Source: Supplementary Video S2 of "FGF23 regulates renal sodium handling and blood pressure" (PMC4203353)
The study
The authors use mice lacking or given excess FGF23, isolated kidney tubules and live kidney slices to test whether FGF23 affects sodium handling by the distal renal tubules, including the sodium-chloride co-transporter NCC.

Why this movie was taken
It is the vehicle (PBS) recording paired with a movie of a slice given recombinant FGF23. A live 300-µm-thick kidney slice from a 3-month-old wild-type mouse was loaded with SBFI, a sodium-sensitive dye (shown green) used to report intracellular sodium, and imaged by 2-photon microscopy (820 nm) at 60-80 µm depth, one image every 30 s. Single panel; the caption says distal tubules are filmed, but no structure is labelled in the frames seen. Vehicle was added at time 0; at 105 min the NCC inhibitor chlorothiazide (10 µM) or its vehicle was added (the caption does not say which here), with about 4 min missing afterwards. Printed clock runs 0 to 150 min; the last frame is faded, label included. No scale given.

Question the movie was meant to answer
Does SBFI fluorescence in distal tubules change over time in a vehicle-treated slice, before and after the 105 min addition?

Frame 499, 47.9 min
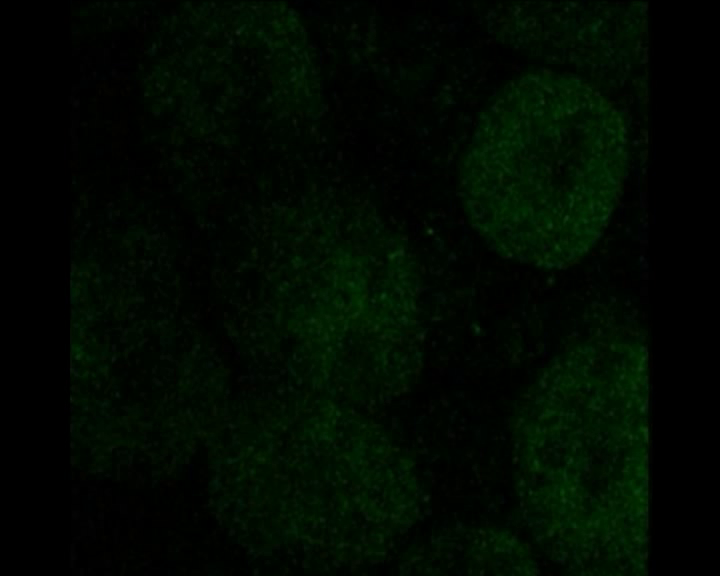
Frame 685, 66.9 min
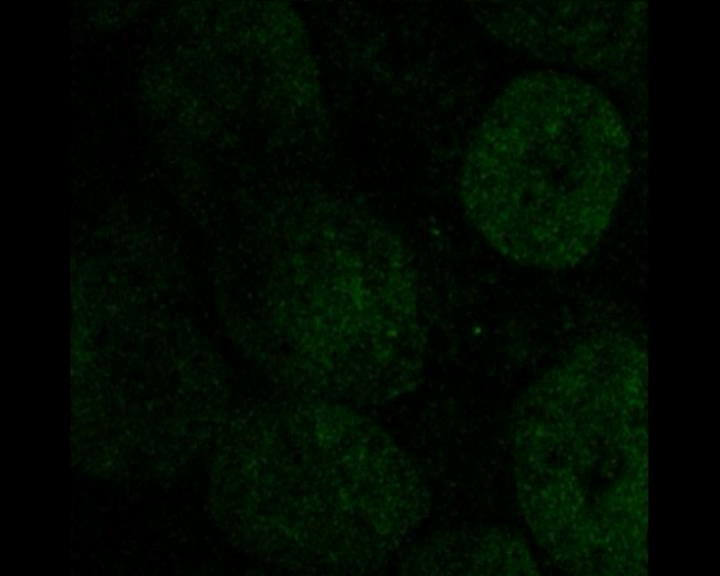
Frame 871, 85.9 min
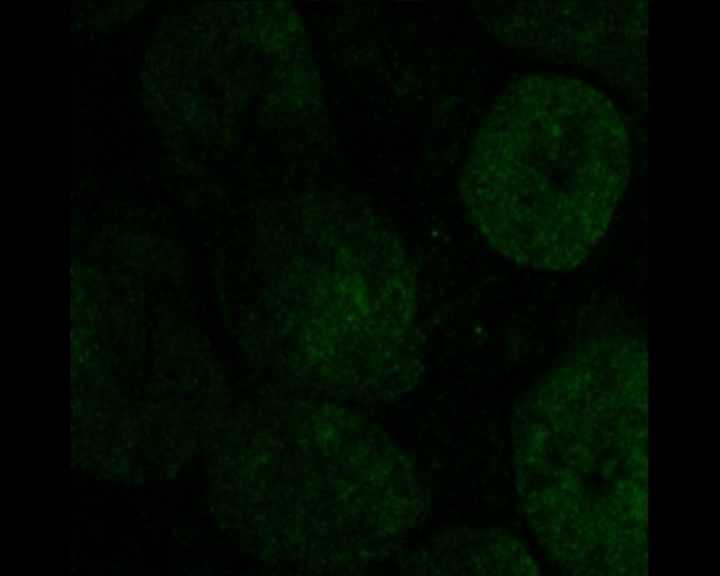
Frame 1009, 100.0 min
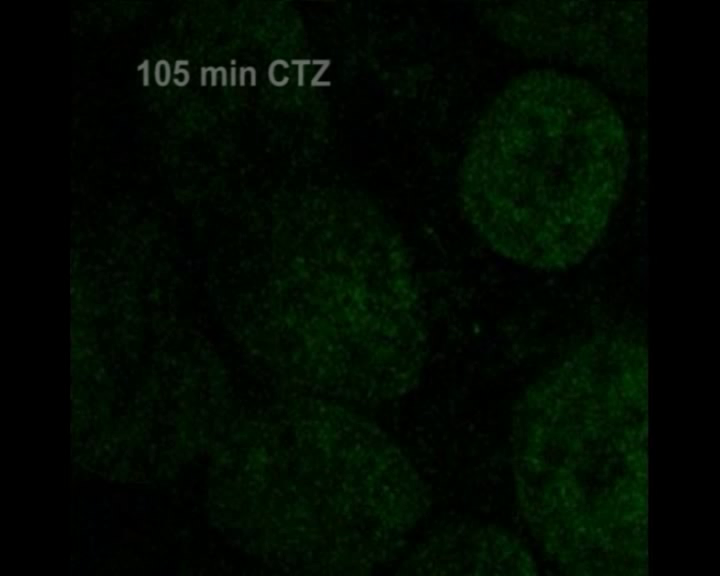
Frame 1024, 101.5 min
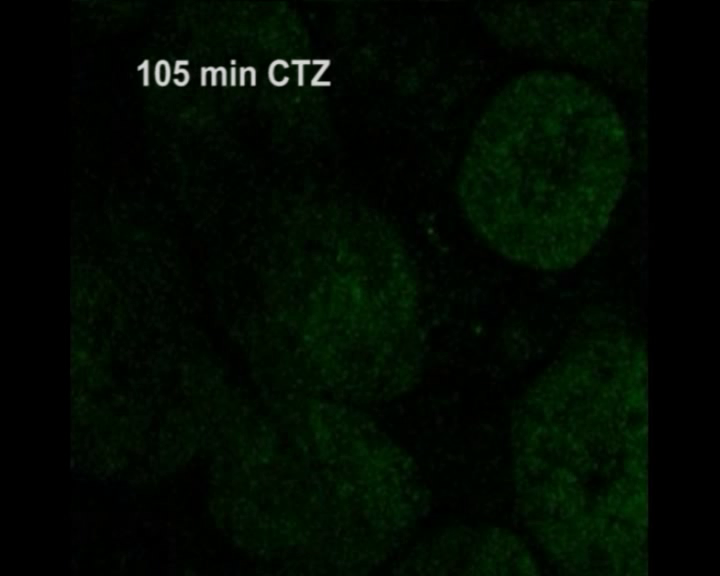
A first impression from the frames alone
The images under the later labels, including '105 min CTZ' and '150 min', repeat the opening vehicle sequence. Frames: my image comparisons during the notes found the fine dye pattern and the random grain of the first showing returning image by image after about 48 min and again after about 99 min, with a changed framing and display level. Knowledge: independent two-photon images of living tissue do not share random noise. Inference: the file has no independent observation of tubule sodium late in vehicle or after chlorothiazide. A flat SBFI signal here therefore cannot serve as the control for the paired FGF23 recording. The frames do not show how this arose; a placeholder, an export or looping error, or a wrong clip are all possible. The label does settle one thing the caption leaves open: the intended second addition was chlorothiazide.

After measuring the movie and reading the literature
Control kidney video shows one clip three times
The vehicle-control video of sodium dye in a kidney slice, labelled as running to 150 minutes, is one short image sequence played three times under different time labels, so it holds no independent view of late vehicle or of the sodium-transport blocker.

What cannot be tested comes first: the original time-stamped images and region values are not available, so the cause of the repetition, and whether the published graph shares it, stay open. What can be seen is the repetition itself.

The vehicle movie is meant to be the calm partner of the FGF23 recording: does sodium dye in kidney tubules stay flat for 105 min, and does blocking NCC then change anything? The file can answer neither, because it holds one short recording shown three times.

Tubule outlines persist in a living slice, but two-photon speckle is new in each image. I aligned the first showing to the second (about 19 px), removed each showing's average picture and compared the speckle. Of 327 decoded frames from 499 to 1477, all 327 found their best partner in the first showing at the expected offset of about 500 or 1000 frames, 322 with r above 0.5. The five weaker ones lie directly after a seam, where the partner is the dark fade-in. The best wrong partner reached only 0.18. Within a showing the same speckle is lost by about 15 frames. Crops show the same grains, and the slow interstitial decline restarts at each seam.

The FGF23 movie is the method's control: four clips, no repeats, maximum r 0.11. Codec or detector patterns should have appeared there too.

The brightness step near 48 min is nearly a pure added offset (+2.6 grey levels, gain 1.015), so it is display, not sodium. Framing changes only at this first seam. From the image rhythm (8.33 frames) I infer about 60 images per showing, roughly 30 min at the stated cadence.

The on-screen label names chlorothiazide, which the legend leaves open, but no independent post-drug image follows it.

The paper cites S2 for unchanged vehicle fluorescence and does not mention repetition. Figure 3G plots all vehicle branches from 3-6 samples but prints no vehicle image, and the figure's source data are blots only. So the movie falls as evidence, while the graph is neither supported nor refuted by it.

Reuse of one image for several conditions is a known, often innocent, publication error (PMC4941872); only this instance is new. I found no correction in the searchable literature. This is a movie-assembly artefact, useful to know for anyone reusing S2, but not biology.

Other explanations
1. Independent images of stable tissue that look alike (<1%). Static structure was removed; grain is lost by about 15 frames yet returns near 500 and 1000; S1, also stable tissue, shows no return.
2. Codec pattern (<1%). A 15-frame rhythm is present, but it would match at many offsets; non-partners never exceed 0.18 and S1 has none.
3. Fixed-pattern detector noise (<1%). It would correlate all pairs; typical non-partners are about -0.02.
4. A decoding loop in this pipeline (<3%). Labels, framing and display differ between showings and S1 decoded normally. I had only decoded frames, not the original MPEG, so this is inferred.
5. Accidental wrong clip, placeholder, or intentional looping: frames cannot distinguish them.

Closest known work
Nearest known, opened: PMC4941872 (Bik et al. 2016; passages). Same kind: identical images presented as different conditions (category I, often honest error) or with repositioning (category II). Differs: it screened figure images, and the passages I read do not cover video. What is left as new is only this instance in this file.
PMC4203353 (source, passages and Fig 3 opened): states flat vehicle SBFI and cites S2; repetition not mentioned.
PMC3983685 (passages opened): related 2014 FGF23 study, 2-photon Fluo-4 in kidney slices with supplementary videos; different dye and transporter. Its videos were not tested and nothing is claimed about them.
PMC13558592 (not opened, abstract opening only): automated detection of duplicated frames in general video.
Searches found no correction; journal web pages and post-publication comment sites could not be searched.

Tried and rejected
- S1 for the same fault: absent. A check printed no numbers and was redone as a check. The shift-tolerant test sampled only 2-3 frames per clip in S1, so it is a spot check; the unshifted test used all frames in the tested segments.
- A check's low row-maxima for S2 clip 3 come from restricting clip 3 to frames 1165-1320. A check's failures (505-526, 1003-1027) came from masking the fade-in; a check redid it with all frames and left 5 weak ones.
- My first version quoted 4.17 for the last interstitial value of clip 3; that bin ran into the fade-out. Corrected to 4.55.
- S1 has level changes at its own seams: tubule minus interstitium 14.8 to 30.5 near frame 500; interstitium 12.4 to 1.4 near frame 1500. Display or acquisition settings may differ between clips, but this cannot be separated from a real FGF23 change; no claim made.
- sd13 gave no text, so its page was viewed: blots only.

